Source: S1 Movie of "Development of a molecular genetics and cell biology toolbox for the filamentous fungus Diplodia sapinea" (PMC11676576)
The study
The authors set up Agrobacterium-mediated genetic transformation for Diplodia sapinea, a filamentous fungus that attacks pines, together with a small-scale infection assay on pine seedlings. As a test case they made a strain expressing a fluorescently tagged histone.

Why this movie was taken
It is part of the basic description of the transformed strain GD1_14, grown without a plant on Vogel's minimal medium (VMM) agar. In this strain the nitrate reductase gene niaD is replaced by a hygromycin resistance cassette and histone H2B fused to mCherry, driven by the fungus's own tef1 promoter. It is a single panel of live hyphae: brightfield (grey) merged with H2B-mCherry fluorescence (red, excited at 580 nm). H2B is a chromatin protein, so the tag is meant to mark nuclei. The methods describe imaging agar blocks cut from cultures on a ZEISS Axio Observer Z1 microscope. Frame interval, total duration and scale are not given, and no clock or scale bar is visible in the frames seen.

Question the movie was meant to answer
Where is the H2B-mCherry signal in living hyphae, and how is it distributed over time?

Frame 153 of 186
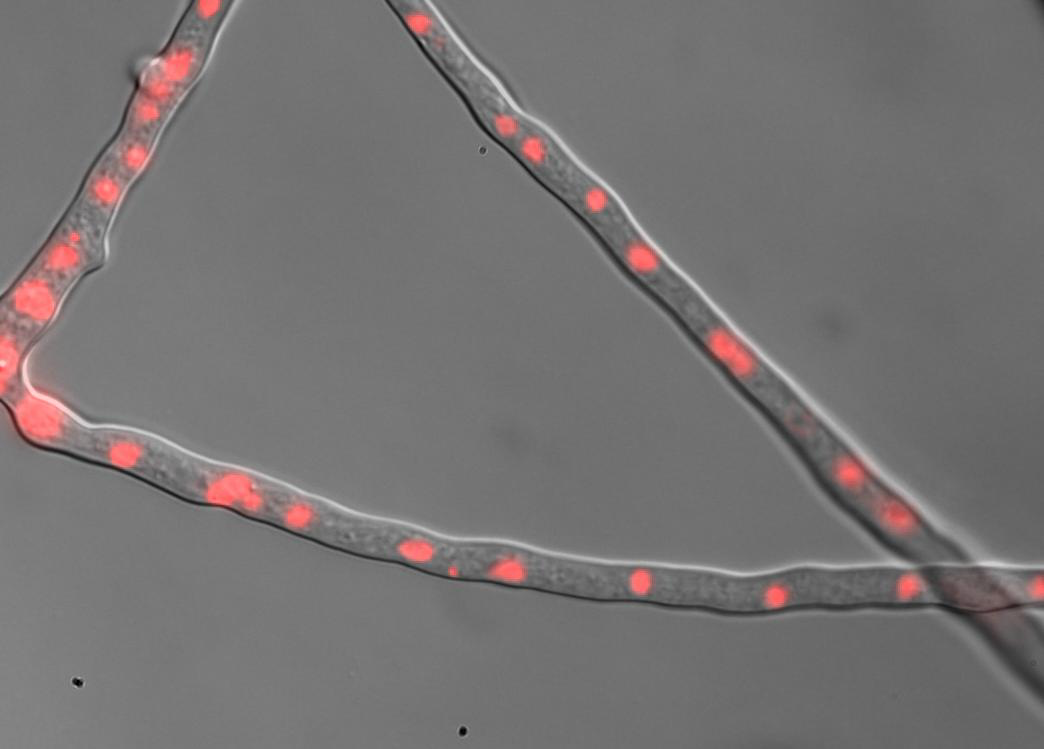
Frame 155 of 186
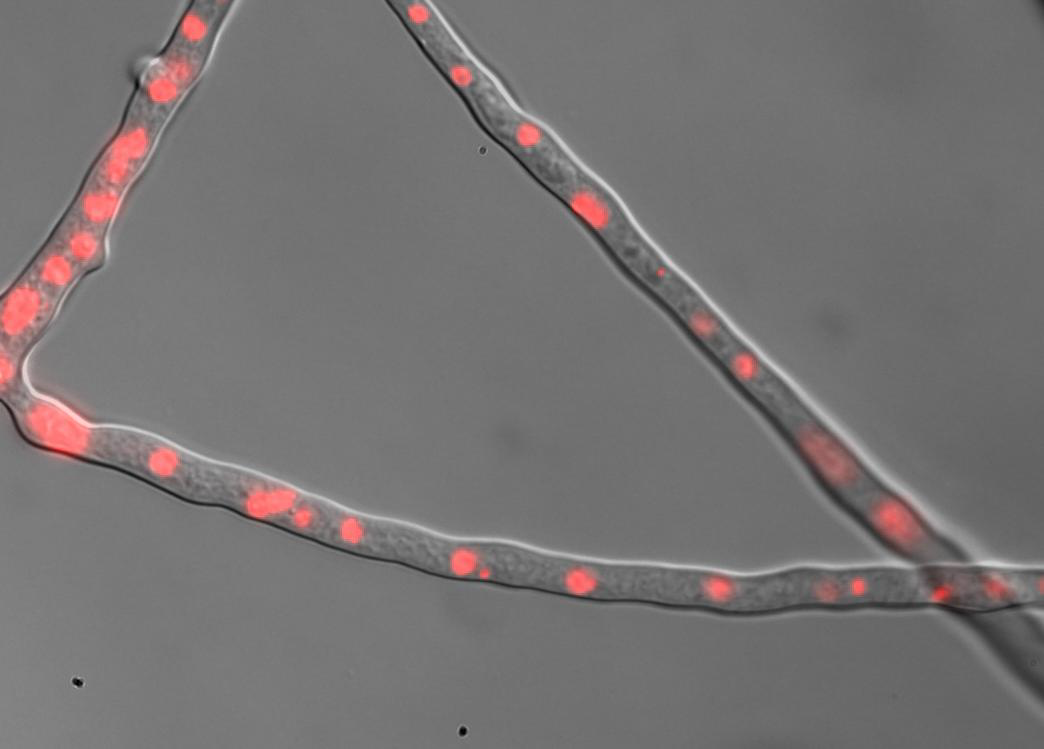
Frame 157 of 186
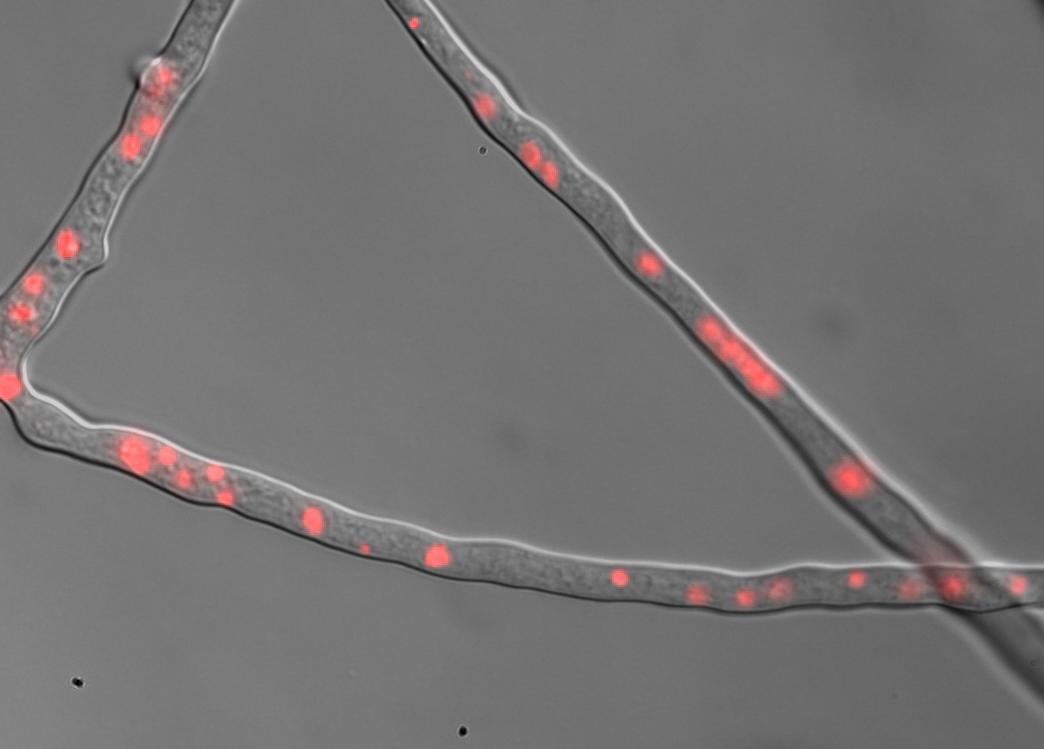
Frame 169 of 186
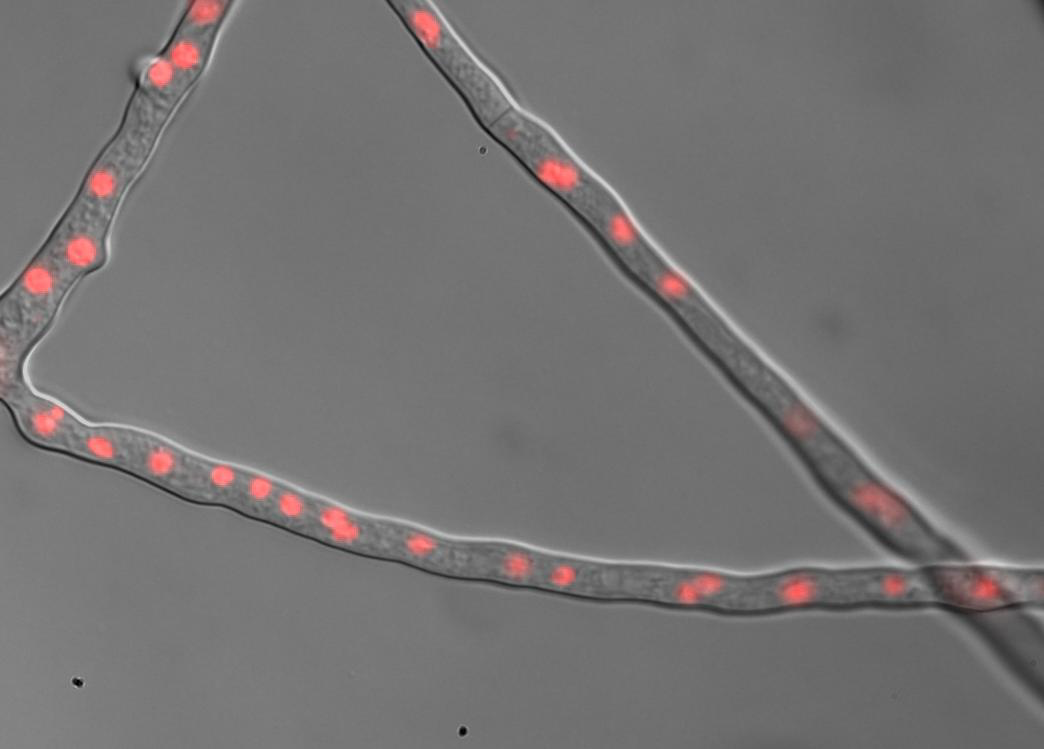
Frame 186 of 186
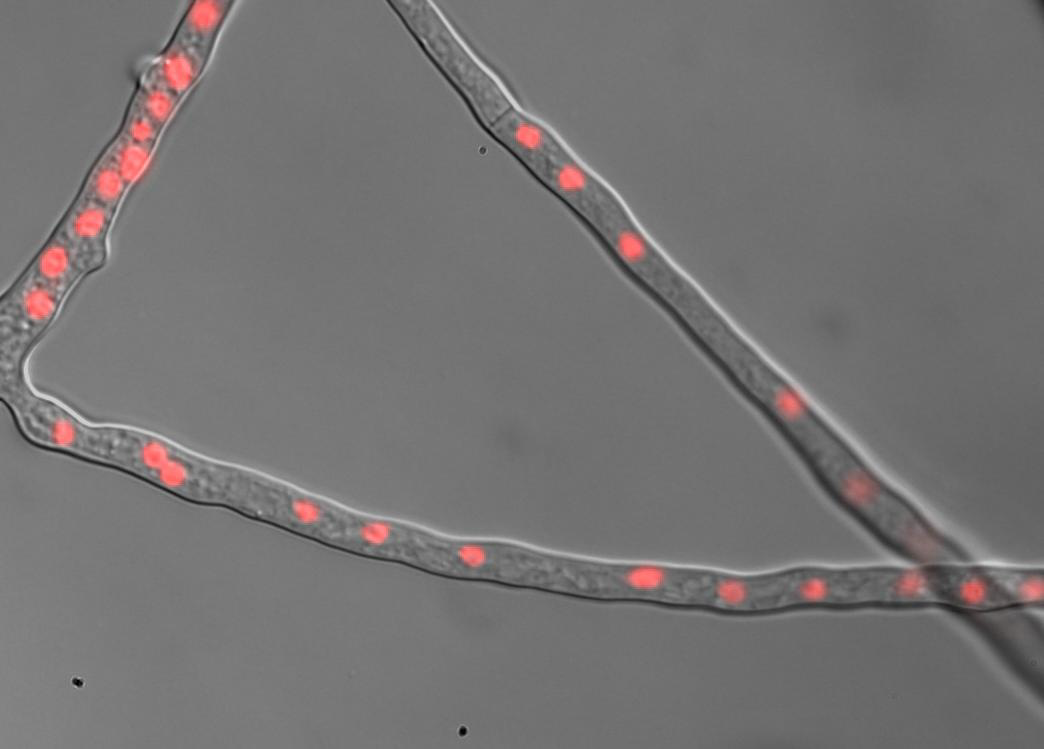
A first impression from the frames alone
A new cross wall coincides with arrest of nuclear streaming and emptying of the segment behind it. Seen: a thin line crosses the hypha from about frames 162-163 and darkens. The earlier fast one-way stream is replaced by hovering and oscillation, and the visible segment behind the line holds no nuclei by frame 186. Established: ascomycete septa keep a pore that can pass nuclei and can be plugged. Inference: the septum throttles flow, or flow fails first and septation follows. The order matters, because it would show whether septation sets transport domains in this fungus.

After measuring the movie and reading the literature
New cross wall seen; flow arrest not shown
A new cross wall really does appear in one fungal thread, but nuclei keep moving near it, mostly backward later on, and a wall-free neighbouring thread also drifts backward, so the movie does not show that the wall stops or redirects the flow.

One hypha of Diplodia sapinea makes a new cross wall in this movie. Nothing is visible at the site through frame 161; a thin full-width line is faint at 162, clear at 163 and darkens until about 180. Drift is negligible and no similar line arises in the branch. With similar mature septa in Fig 4, a forming septum is very likely, though no wall stain was used. This is one event.

Nuclear traffic does not arrest. Ahead of the wall, nuclei keep moving, and in 11 of 15 resolved frames from 171 to 186 they move backward, where in frames 111-134 only 3 of 19 were backward. The branch, with no detectable wall, is backward in 16 of 22 resolved frames after 162, against 15 of 104 in frames 2-110. That argues against a purely local effect of the wall, but it is a single control; the third hypha could not be measured.

The order of events is not settled, and this must weigh against any strong claim. The kymographs suggest by eye that the fast stream broke up before the line. Yet the measured direction in this hypha stays mostly forward until 170 and turns backward about nine frames after the line, as a wall effect would also predict. The matcher accepts 25-32% of windows from unrelated frames, so individual frames cannot decide it.

The empty segment behind the wall is real in the last four frames. It lies within 153 pixels of the image edge, and large nuclei drift out through that edge. Earlier empty frames exist, although several are dim or defocused rather than empty.

One detail suggests the wall was still open. A small nucleus and a tiny dot ahead of it at 170-172 are gone at 173, when a nucleus and a dot of nearly the same brightness appear behind. Nuclei behind the wall can also appear 62-82 pixels further on in one frame, so entry from the edge remains a rival. This is one candidate passage, about 65% likely.

The cause of the traffic change is untested. A drop in signal per spot in the branch at 157-160 hints at near-synchronous division, but the hypha with the septum does not show it.

The source paper reports many nuclei per compartment, not septation or flow. Septum formation, nuclei crossing pores and reversing nuclear flow are known in other fungi. The finding is one ordinary septation in a new species, without evidence that it sets a transport domain.

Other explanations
1. The septum throttles or redirects flow in its own hypha (first reader), about 22%. For: backward drift there is measured from 171, after the line; no full-sized nucleus was clearly seen to cross after 162; nuclei press against the ahead side at 168 and 183. Against: the line-free branch drifts backward too; movement does not stop; 1 small nucleus may have crossed.
2. Flow fails first and septation follows, about 10%. For: the fast stream looks broken up before the line by eye. Against: measured direction is still forward until 170; n=1.
3. Fold, scratch or focus change, under 3%. Against: abrupt full-width onset, steady darkening, fixed position; similar septa in Fig 4B.
4. For the emptying only: field-edge loss and ordinary gaps, about 75%. Against: early gaps are partly detection failures, and 4 frames in a row empty with sharp focus is not matched cleanly earlier in this movie.
5. For the passage only: a different small nucleus entered from the edge while the ahead pair went out of focus, about 35%.

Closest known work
Nearest opened: PMC4011870, live septum development in Neurospora crassa, about 5.5 min from membrane ingrowth to completed septum; its introduction says nuclei flow freely through the pore. Same: a septum forming in a multinucleate ascomycete. Differs: actin markers; the passages read do not track nuclei before and after. 
PMC13556228 (opened): male nuclei squeeze through septal pores in Podospora; differs: sexual hyphae, existing septa. 
PMC2695808 (opened): septa open or closed by age and conditions in Schizophyllum; pores up to 500 nm pass nuclei; differs: basidiomycete, mature septa. 
PMC6775453 (opened): an oomycete study citing flow reversal by osmotic gradients in Neurospora and periodic inversion of mass nuclear flow in Aspergillus nidulans. 
PMC9194903 (opened): review of nuclear movement between compartments. 
Seen in search only: PMC5656841, PMC5519613, PMC2694278. 
Left as new: one septation event with labelled nuclei moving around it in D. sapinea; one search for Botryosphaeriaceae found no live nuclear imaging.

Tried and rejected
Wide-window cross-correlation: many lags at the search limit; the script then crashed. Overlapping-window counts: replaced by per-frame counts from non-overlapping windows, which weakened the branch contrast and moved the neighbour's reversal to about 171. Affine matching: null threshold so high that few neighbour frames resolve. Left parent hypha as a second control: too few resolved frames. Second septum in the branch near x=740: not supported. Forward crossing at 182-183: signals 791 and 1467 do not match, undecided. My earlier claim that flow clearly changed before the line: withdrawn.

